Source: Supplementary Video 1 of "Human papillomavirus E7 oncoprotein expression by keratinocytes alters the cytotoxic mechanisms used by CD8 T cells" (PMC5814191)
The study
The authors co-culture primary mouse keratinocytes, either non-transgenic (B6) or expressing the HPV E7 oncoprotein from the keratin-14 promoter, with activated antigen-specific CD8 T cells, and use long time-lapse microscopy to study contacts between the two cell types and the fate of each.

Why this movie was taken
It is an example of the extended-duration imaging assay. Keratinocytes (larger, unstained cells) were loaded with the SIINFEKL peptide recognised by the T cells; T cells (smaller, under about 10 µm) carry EGFP (green). The medium contains SR-FLIVO, a cell-permeant dye that turns cells red when intracellular caspases are activated. Single panel, transmitted light with green and red overlaid, ×10 objective, 37°C. The printed clock runs from 0:00:00 to 29:58:07 (h:min:s); 90 frames, so about 20 min apart if evenly spaced (the methods state 12 min acquisition). Scale bar 30 µm. Which keratinocyte genotype is shown, and whether any inhibitor was added, is not stated.

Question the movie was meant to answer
How do T cells move and interact with keratinocytes over 30 h, and does the caspase signal or appearance of either cell type change, and when?

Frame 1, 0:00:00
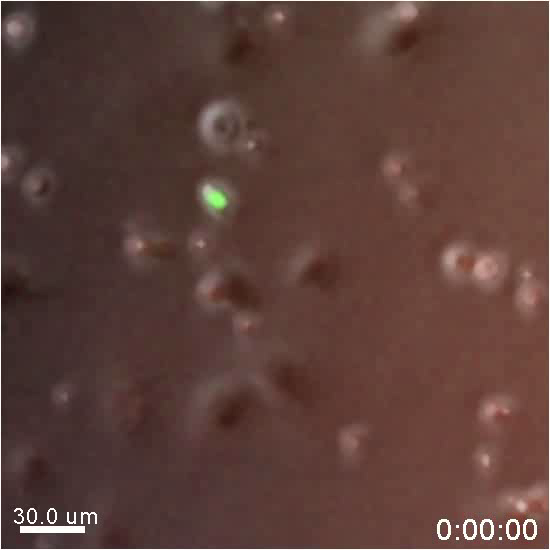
Killer CD8 T cells protect skin by recognising peptide held in MHC class I on a keratinocyte. T-cell receptor engagement normally stops the crawling T cell, builds a synapse and directs perforin and granzymes, or Fas ligand, at the target, whose caspases then drive apoptosis. Here the keratinocytes are loaded with SIINFEKL, so any cell with suitable MHC should be recognisable. The assay asks how long contacts last and which partner dies, since activated T cells can also undergo apoptosis. EGFP marks the T cells, and SR-FLIVO binds active caspases and so reports apoptotic commitment.

At the start, one T cell is clearly EGFP-positive. It is compact and slightly elongated, about 10 µm long, which suggests the polarity of a motile cell, though one frame cannot show movement. It is clear of other cells: the nearest rounded, refractile cell, roughly 20 µm across and probably a keratinocyte that has not spread, lies some 15–20 µm away, so no synapse is possible yet. Other cells are scattered, many of low contrast. Several small bodies and paired round cells carry faint SR-FLIVO spots, possibly cells already damaged during isolation, but the uneven red background makes weak signal unreliable. The EGFP-positive T cell shows no obvious caspase signal.

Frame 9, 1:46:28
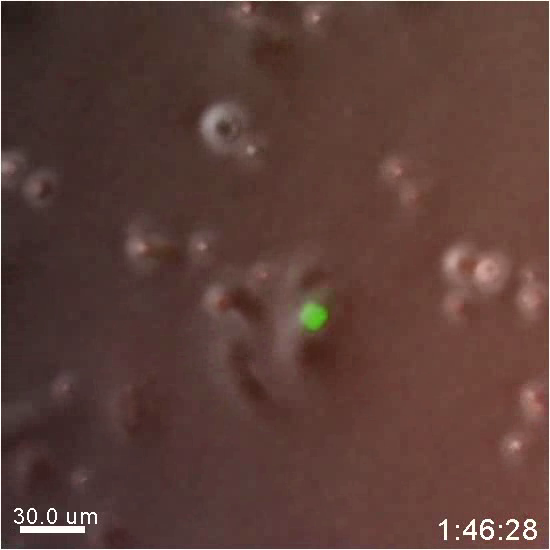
The T cell switches from fast searching to confined probing, as a CD8 T cell does when it meets a surface that may carry its antigen. It travels about 45 µm in the first 13 minutes (at least 3 µm/min), confirming that it was motile, and by 0:13 it lies against a low-contrast cell. It stays there for some 40 minutes, stretching to nearly 20 µm, then moves along the same group, broadening, becoming two-lobed and finally compacting.

These reversals and short steps fit repeated actin-driven probing with direct contact, possibly with transient T-cell receptor signalling, but not one fixed synapse. The dimmer EGFP probably reflects flattening or a change of depth.

The low-contrast bodies probably include flat, attached keratinocytes, since their outlines reshape into an arc; if so, this is where the T cell's contact with peptide-loaded targets begins. Neither these nor the T cell gains clear SR-FLIVO signal, so no killing is evident yet.

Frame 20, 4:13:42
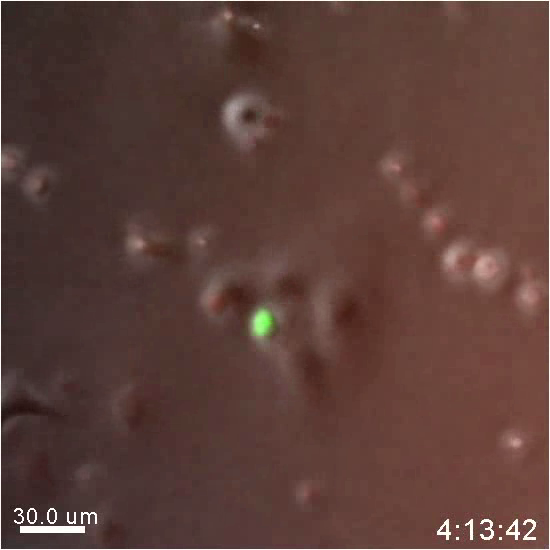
The T cell keeps patrolling a group of low-contrast, probably attached keratinocytes instead of committing to one target. Most 13-minute moves are only about 3 to 25 µm. The exceptions are a run of roughly 40 µm to the group's far edge at 3:19 and a return of about 50 µm by 3:46, after which it shifts only about 10 µm in 27 minutes. Returning suggests that adhesion or antigen signals hold it locally, although chance turning on a confined surface could do the same. In earlier work with this kind of co-culture, long attachments to keratinocytes required cognate peptide (PMC4011687).

A faint EGFP-positive extension early on is probably a uropod or membrane protrusion. EGFP alternates between broad and dim and compact and bright, supporting a change in shape or depth rather than lost viability.

The keratinocytes also remodel: the earlier arc becomes a broader patch and neighbouring bodies shift, consistent with living cells spreading or crawling. Neither they nor the T cell clearly gains SR-FLIVO signal, so about four hours of repeated encounters have produced no visible killing so far. Small, faintly SR-FLIVO-positive bodies change position, but drifting debris and motile cells cannot be separated here.

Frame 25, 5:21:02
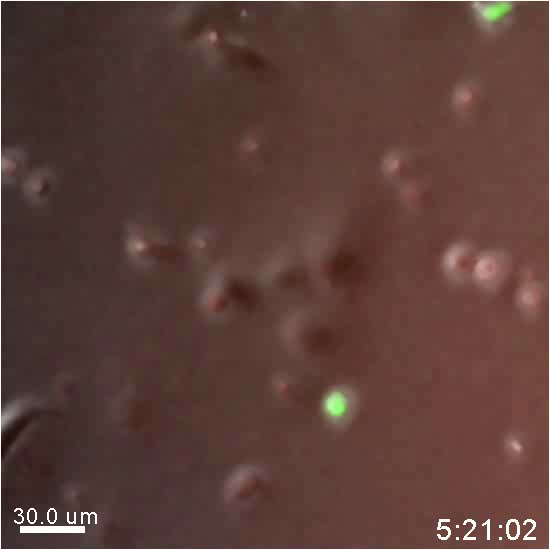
The first T cell ends nearly five hours of contact with the keratinocyte group, then slows and rounds up. It moves about 17 and then 25 µm in successive 13-minute intervals to a position just beyond the lowest keratinocyte. At 4:40 and 4:54 that keratinocyte is still joined to it by a thin process. By 5:07 the two have separated, the process has shortened toward the keratinocyte, and the T cell has compacted; it shifts only about 2 µm in the last interval. The process may be a retraction fibre or an adhesive tether pulled out by the departing T cell. It shows physical attachment, but an immune synapse cannot be identified.

A second EGFP-positive T cell appears close against the rounded, refractile cell, then leaves within 13 minutes. It runs about 50 µm, bent and elongated with a dim trailing end, as actin-driven crawling would produce. Such a brief encounter argues against stable arrest there.

The rounded cell itself leaves the field. Several small bodies shift in broadly the same direction while others stay fixed, so loosely attached cells may be drifting. Neither T cell nor the grouped keratinocytes gain clear SR-FLIVO signal.

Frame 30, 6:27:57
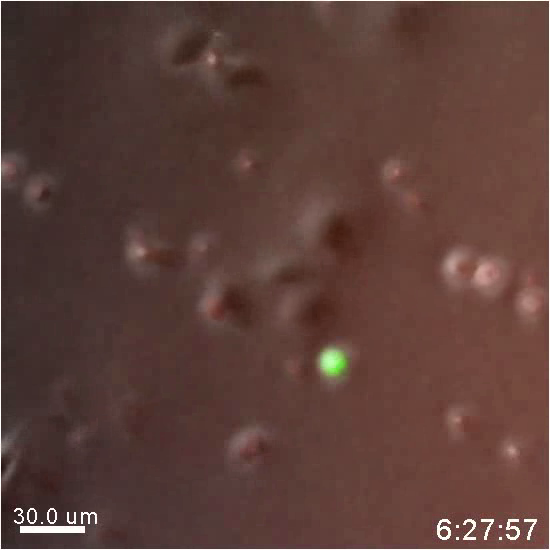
The first T cell has stopped crawling. It stays round and within about 3 µm for 40 minutes, as if the polarised actin that drives migration has been dismantled. An antigen-induced stop signal could do this, but the cell sits just clear of the visible keratinocytes, with no evident synapse. Resting, rounding before division or early decline are equally possible. It keeps bright EGFP without clear SR-FLIVO signal, so nothing indicates apoptosis.

Its late shift of roughly 20 µm toward the keratinocyte group is probably not renewed chemotaxis. It stays round, and a nearby rounded body moves in much the same way, while other small bodies drift in that general direction and firmly attached cells barely shift. Weak adhesion and slow fluid flow would explain this.

Two of the grouped keratinocytes relocate about 14 µm, mostly in the first 40 minutes, before the T cell does, which fits slow crawling by living cells. The second T cell has left the field, and no keratinocyte shows clear caspase activation.

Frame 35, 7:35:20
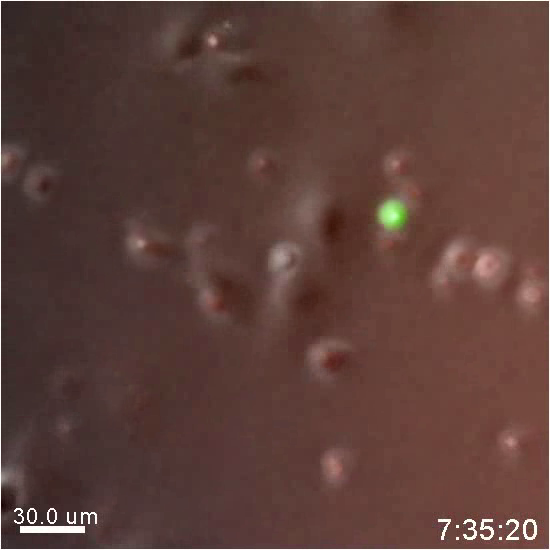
The EGFP-positive T cell remains round and is probably being carried, not crawling. After an initial step of 3–4 µm it covers about 17–19 µm in each 13-minute interval, some 75 µm in all. It brushes past the lower keratinocyte of the group around 6:54 without settling. A small, faintly SR-FLIVO-positive body travels beside it, and several other loose bodies drift broadly the same way while attached cells barely shift. This strengthens the case for weak adhesion and slow flow over chemotaxis; one drifting body halts at a pair of round cells, presumably caught there.

A thin, low-contrast keratinocyte in the group probably rounds up. Between 6:54 and 7:08 it gives way, at the same place, to a refractile body about 12 µm across with a faint process still trailing, as when cortical actomyosin contracts and adhesions release. Mitotic entry, partial detachment or early injury could each cause this, or another cell may have come into focus. The T cell is about 30 µm away at that moment and no clear SR-FLIVO signal appears, so no killing is seen. However, the T cell had touched this group for nearly five hours before, so a delayed effect of those contacts cannot be excluded.

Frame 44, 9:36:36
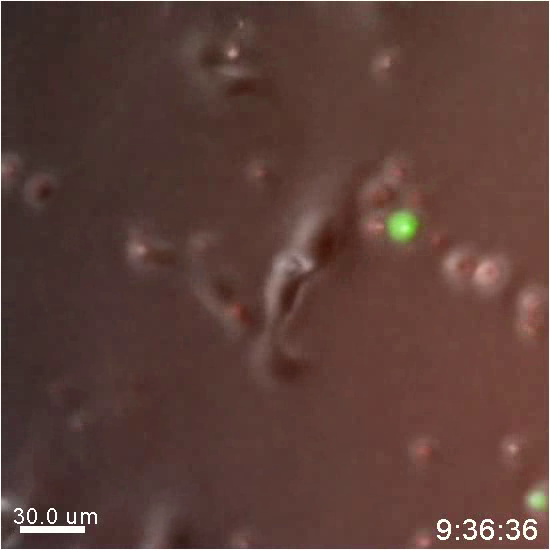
A keratinocyte in the attached group is spreading and elongating, the opposite of apoptotic collapse. It is the lower one, probably the cell that was tethered to the T cell before five hours. Its margin becomes sharp by 8:42–8:56, and a process then reaches some 20 µm further, ending in a broad, lamella-like foot. Actin protrusion and new adhesions would explain this. The refractile body that appeared at 7:08 does not respread: it stays compact, lodged where this cell meets its upper neighbour. It is therefore a separate small cell, probably the one that rounded up, and I see no division into two daughters. The upper neighbour also shifts about 12 µm.

The first EGFP-positive T cell has stopped drifting. Still round, it moves less than 8 µm net in two hours and has probably lodged against small bodies. Two faintly SR-FLIVO-positive bodies travel roughly 80 and 110 µm, then settle beside it, as passive capture would produce, though unlabelled crawling cells are possible.

A smaller, dimmer EGFP-positive cell shows at the field's edge at 8:42. One like it enters at 9:23 and moves about 25 µm in 13 minutes against that drift, suggesting active crawling. Neither the T cells nor the elongating keratinocyte shows clear caspase activation.

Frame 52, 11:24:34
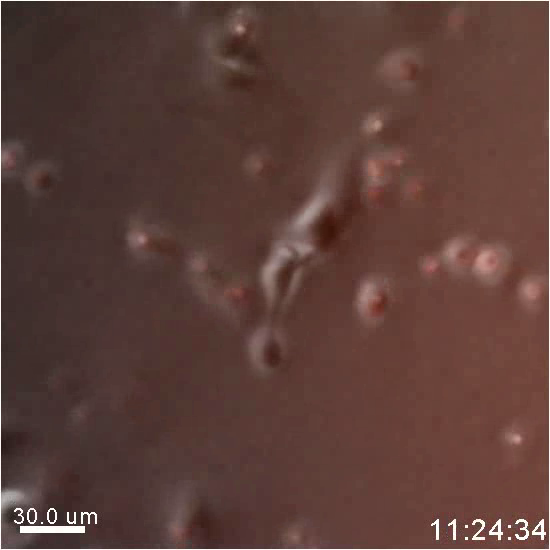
The round EGFP-positive T cell is lost, and possibly dies. It stays in place, but its EGFP falls by about a third between 9:50 and 10:30, and by 10:44 its site is empty apart from a small bright speck without EGFP. It shows no clear SR-FLIVO signal first. Fading then disappearance would fit membrane failure with EGFP leaking out, but a change of depth followed by detachment into flow is equally possible, since a rounded neighbour also leaves the cluster. A dim EGFP-positive cell about 85 µm away at 10:44 could be the same cell after a move of at least 6 µm/min. It is much smaller and only about a third as bright, though, and resembles the dim cell seen earlier at the field's edge. A brighter T cell also skims the field's lower edge at 10:17–10:44. From 10:57 no EGFP-positive cell remains in the field.

The elongating lower keratinocyte partly reverses its spreading: its broad foot narrows between 10:17 and 10:44 into a compact body on thin processes. Adhesion loss and actomyosin retraction probably explain this, though the body could be a separate cell. The attached keratinocytes gain no clear SR-FLIVO signal. A rounded, EGFP-negative body enters already SR-FLIVO-positive and drifts roughly 100 µm alongside smaller bodies, so it was probably damaged elsewhere.

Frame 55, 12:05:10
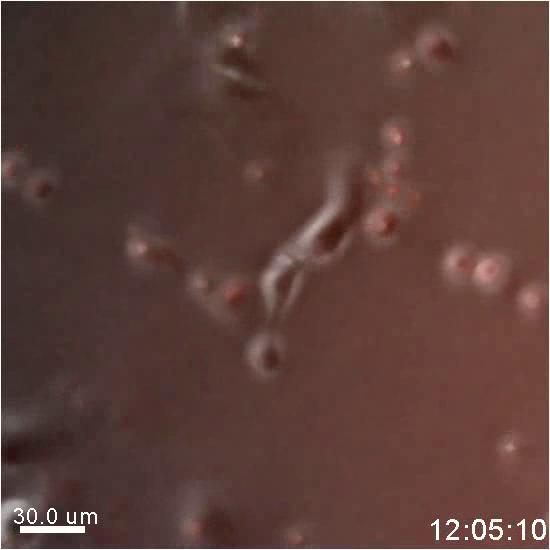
No killing encounter takes place here: no EGFP-positive T cell is visible, so the attached keratinocytes are without T-cell contact while loose, probably damaged cells collect beside them. The SR-FLIVO-positive rounded body noted earlier travels nearly 40 µm in the first 27 minutes, then halts against the cluster of small bodies flanking the upper keratinocyte. A smaller SR-FLIVO-positive body joins the same cluster, and others move the same general way, so passive drift and sticky capture explain this better than recruitment. Apoptotic cells commonly lose adhesion, and sticky surfaces or trapped matrix could then hold them.

The attached chain now consists of two keratinocytes end to end, with the small refractile body at their junction. The lower one keeps its stretched shape and its thin processes to the rounded body at its far end. The upper one becomes sharp-edged and elongated and its upper process bends, probably modest remodelling, since the whole field shifts about 4 µm. Neither gains clear SR-FLIVO signal despite the bodies alongside, so nearby caspase-positive material has no visible lethal effect. One small body on the chain's other side looks more strongly SR-FLIVO-positive only at the end, too briefly to call new caspase activation.

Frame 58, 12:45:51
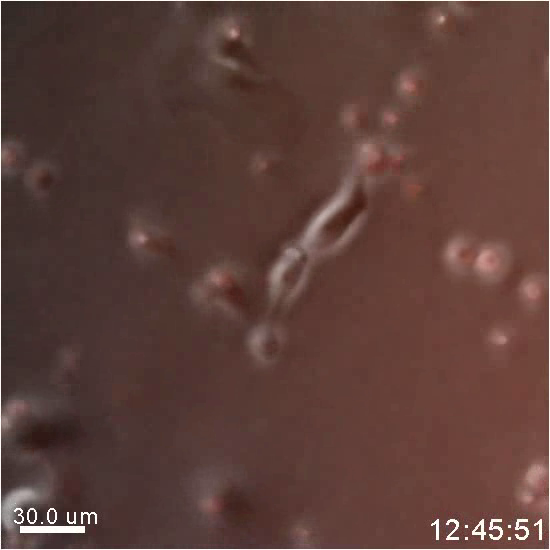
The upper keratinocyte is actively reshaping, straightening into a spindle along its long axis. Its body advances about 8 µm toward the SR-FLIVO-positive cluster, and its bent process swings into line and shortens. In its lower neighbour the two thin processes draw together while still reaching the rounded body at the far end. Polarised actin protrusion with actomyosin tension through the joined cells would produce this; passive dragging by neighbours is less likely because the change is gradual. Both keratinocytes stay free of clear SR-FLIVO signal.

The rounded SR-FLIVO-positive body was held only loosely: it slides past the upper keratinocyte at about 10 µm per 13 minutes and ends at the tip of its process, its signal persisting. Several companions spread out and drift the same way, while one small body stays fixed, so weak, uneven adhesion fits better than attraction to the keratinocyte.

On the chain's other side, a second SR-FLIVO-positive body now abuts its pale neighbour, possibly sticking to it. No EGFP-positive T cell is visible, so none of this reports a present killing contact.

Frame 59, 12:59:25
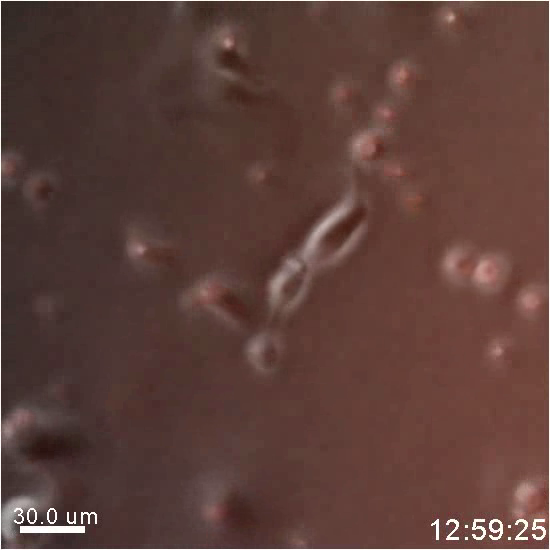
The upper keratinocyte loosens its hold at the end facing the SR-FLIVO-positive cluster. After allowing for a field shift of about 5 µm, its body ends some 5 µm short of its former limit, and the broad process there thins into a fine strand, as adhesion release and actomyosin retraction would produce. Its other end stays joined to the small refractile body and the lower keratinocyte, so this is a local change, and neither cell shows blebbing or clear SR-FLIVO signal.

The rounded SR-FLIVO-positive body moves another 9 µm or so beyond the strand's tip, possibly still tethered, while three smaller companions shift about 6 to 16 µm the same way. Two small bodies alongside stay put, which again fits slow flow with uneven adhesion. One of these may carry weak EGFP as well as SR-FLIVO signal and could be a dying T cell's remnant, but autofluorescent debris is equally plausible. With no intact EGFP-positive T cell visible, the retraction cannot be attributed to a contact happening now.

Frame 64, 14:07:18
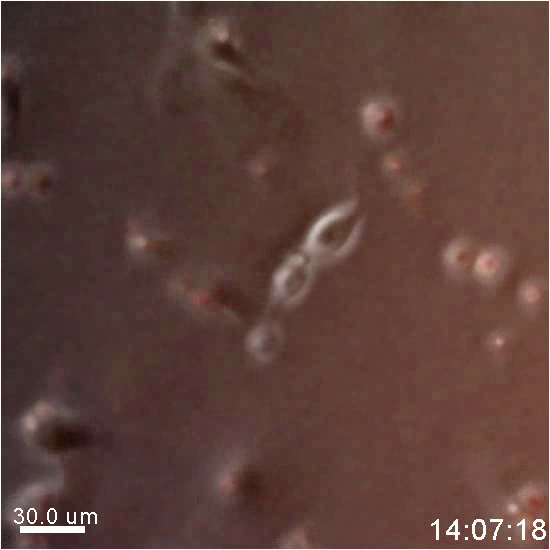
The elongated keratinocyte continues the retraction described last time and contracts from a spindle into a teardrop. Its end strand fades between about 13:13 and 13:40 as the body shortens from nearly 40 to about 30 µm and broadens; its shape then holds. Lost adhesion at that tip, with actomyosin drawing the cell toward its still-anchored end, would explain this. It could precede crawling, rounding or injury, but the cell shows no blebbing or clear SR-FLIVO signal, so apoptosis is not supported.

The SR-FLIVO-positive rounded body steps about 10 µm away as the strand fades, then stays put for nearly half an hour. The timing fits release of a tether, though drift pulling on the strand and independent movement are also possible. Its smaller companions leave the field, while the two neighbouring bodies stay in place, again indicating uneven adhesion. With no EGFP-positive T cell visible, the keratinocyte is remodelling without a detectable T-cell contact.

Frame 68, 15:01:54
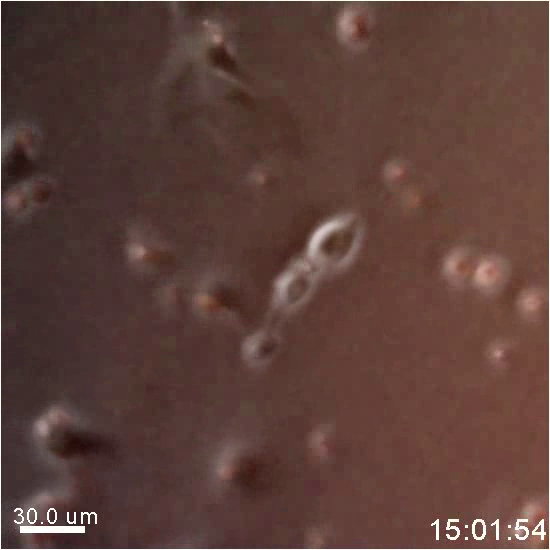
The SR-FLIVO-positive rounded body comes free of its resting place, while the keratinocyte that once reached it finishes withdrawing. Allowing for field shift, the body moves about 13, 26, 12 and then 6 µm in successive intervals, keeping its caspase signal. A smaller body enters and drifts roughly the same way, favouring intermittent release into flow over crawling.

The keratinocyte draws in the last of its teardrop tip, mostly in the final interval, and becomes a blunter oval. Its thin links to the cells at its other end persist, so actomyosin shortening of an unanchored end still fits best. It neither blebs nor gains SR-FLIVO signal.

An elongated, EGFP-negative cell moves about 25 µm against this drift, compacts and stops beside a pair of SR-FLIVO-marked bodies. This is probably active crawling, perhaps by a keratinocyte. One small body beside the group now seems to carry weak EGFP with SR-FLIVO, from a dying T cell or autofluorescent debris. No intact EGFP-positive T cell is visible.

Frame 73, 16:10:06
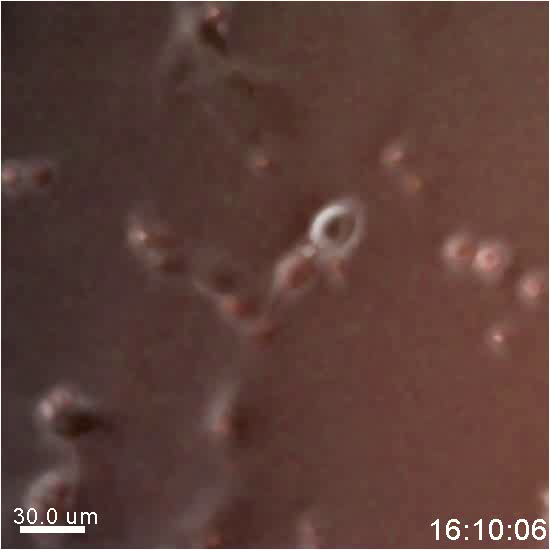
Caspases switch on in the attached group for the first time, in the keratinocyte that was probably the last one tethered to the first T cell, some 10.5 hours earlier. This lower, middle cell of the chain has a pale interior until 15:15; it is SR-FLIVO-positive at 15:29, brighter at 15:43 and still marked at 16:10, while fixed bodies nearby do not change. The cell at the far end of the chain reddens more weakly over the same period, loses its refractile rim and flattens to a streak, so collapse may be starting there. The middle cell neither blebs nor fragments, which fits early apoptosis; dye entry through a damaged membrane is an alternative.

No intact T cell is in view, so the signal is not set off by a contact now. Delayed killing is plausible: in the same kind of co-culture, peptide-loaded keratinocytes died after prolonged T-cell attachment, on average at 21 h, against 5–7% death without T cells (PMC4011687). That baseline, loss of adhesion or stress could also explain one cell. A drifting SR-FLIVO-positive body reaches the middle cell only around 15:56, too late to be the trigger. The body with possible weak EGFP elongates and shifts about 15 µm to the far-end cell. The upper keratinocyte rounds further yet stays SR-FLIVO-negative.

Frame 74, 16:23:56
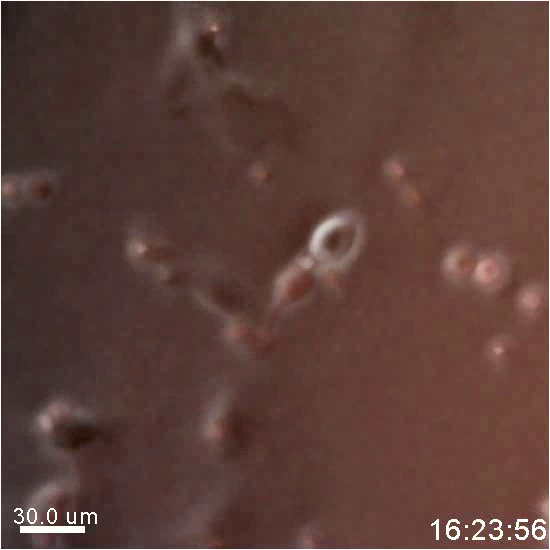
The caspase signal in the attached group persists but does not progress. The middle cell keeps its SR-FLIVO-positive interior, as irreversible dye binding to active caspases would give, and it still has a smooth margin and a tapering process. In other adherent cells, caspase activation can precede visible collapse. With no blebbing or fragmentation here, early apoptosis and dye uptake by an injured cell both remain possible.

After allowing for a field shift of about 6 µm, most cells have barely moved. The clearest change is at the far end of the chain, where a SR-FLIVO-marked body shifts roughly 6 µm away from the low-contrast cell beside it and looks paler. Local loss of adhesion or shape change probably explains this, though a loose body sliding along the chain would look similar.

The retracted keratinocyte remains round, refractile and SR-FLIVO-negative despite touching marked neighbours, so the signal is not visibly spreading. No intact EGFP-positive T cell is visible, so no killing contact is evident.

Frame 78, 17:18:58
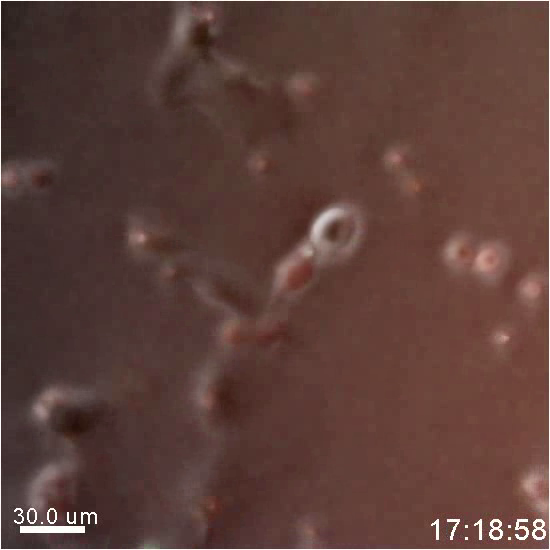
A low-contrast keratinocyte and the SR-FLIVO-positive end of the chain draw together. Allowing for field shift, the keratinocyte advances gradually by about 9 µm and the chain end moves about 6 µm toward it. The keratinocyte's pale margin lengthens until it nearly or actually touches the chain. Protrusion and adhesion-based crawling would produce this slow approach, perhaps aided by tension in the chain, whose marked end also changes from a bent shape to a flatter one.

The middle cell stays SR-FLIVO-positive without blebbing or fragmenting, so execution-phase apoptosis is still not evident. The retracted keratinocyte becomes rounder but stays SR-FLIVO-negative, even as a small marked body passes around its edge. That body then travels to the spread cells beyond, about 100 µm in all, while its neighbours stay put. Flow is likely, but crawling remains possible.

An EGFP-positive T cell returns to the field's edge at 16:37, and weak EGFP is there again at the end. It is far from the marked chain, so its contact cannot have started the signal seen an hour earlier.

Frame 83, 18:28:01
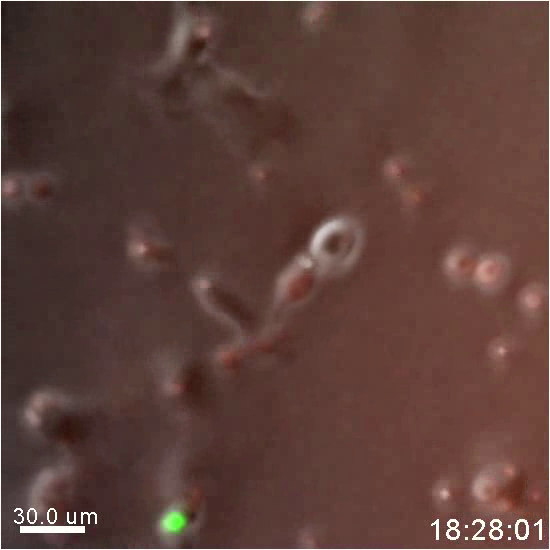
An EGFP-positive T cell leaves a prolonged stop and reaches an attached keratinocyte. It lingers at the field's edge until about 18:14, then moves roughly 25 µm in 14 minutes. Nearby bodies barely shift, so crawling is likely. It ends round and bright, without clear SR-FLIVO signal, near the low-contrast keratinocyte's trailing strand and a marked small body. One timepoint cannot establish a synapse.

That keratinocyte was already moving: allowing for field shift, it crawls about 17 µm, passing the chain's end. My earlier "draw together" was therefore a passing approach, not attachment. The marked chain end thins into a beaded strand, probably stretched or retracting. Its spindle-shaped neighbour gradually draws in its far tip by about 15 µm, opening a gap, as adhesion release with actomyosin contraction would produce.

The middle cell stays SR-FLIVO-positive without blebbing, and the round refractile keratinocyte stays negative. Caspase signal this persistent without collapse still leaves injury-related dye uptake possible.

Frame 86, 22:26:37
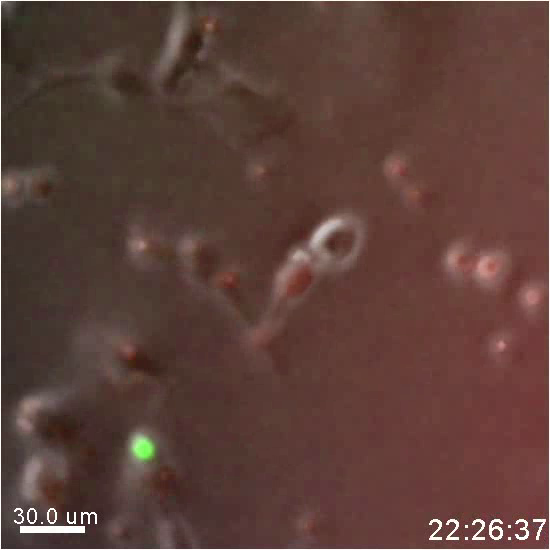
The attached keratinocytes stay active after T-cell contact, with no new killing visible. The low-contrast keratinocyte crawls about 27 µm away, mostly before 21:11, with a broad pale margin ahead and a faint strand behind, as lamellar protrusion and delayed rear release would produce. A small SR-FLIVO-marked body travels with it, probably stuck on, but its own signal does not clearly rise.

The EGFP-positive T cell shifts about 10 µm by 18:42 and is absent at 21:11, so that contact was probably not a lasting arrest. One present at 22:26, perhaps another, is round and SR-FLIVO-negative beside the strand region, some 40 µm from the keratinocyte's body.

The spindle-shaped cell reverses its withdrawal, flattening and extending its far tip to nearly close the gap. A marked bead leaves the chain end, and one appears progressively farther along this cell, probably the same body being carried. The middle cell keeps its SR-FLIVO signal without blebbing, and the round keratinocyte stays negative: signal without collapse for seven hours increasingly argues against rapid apoptotic execution.

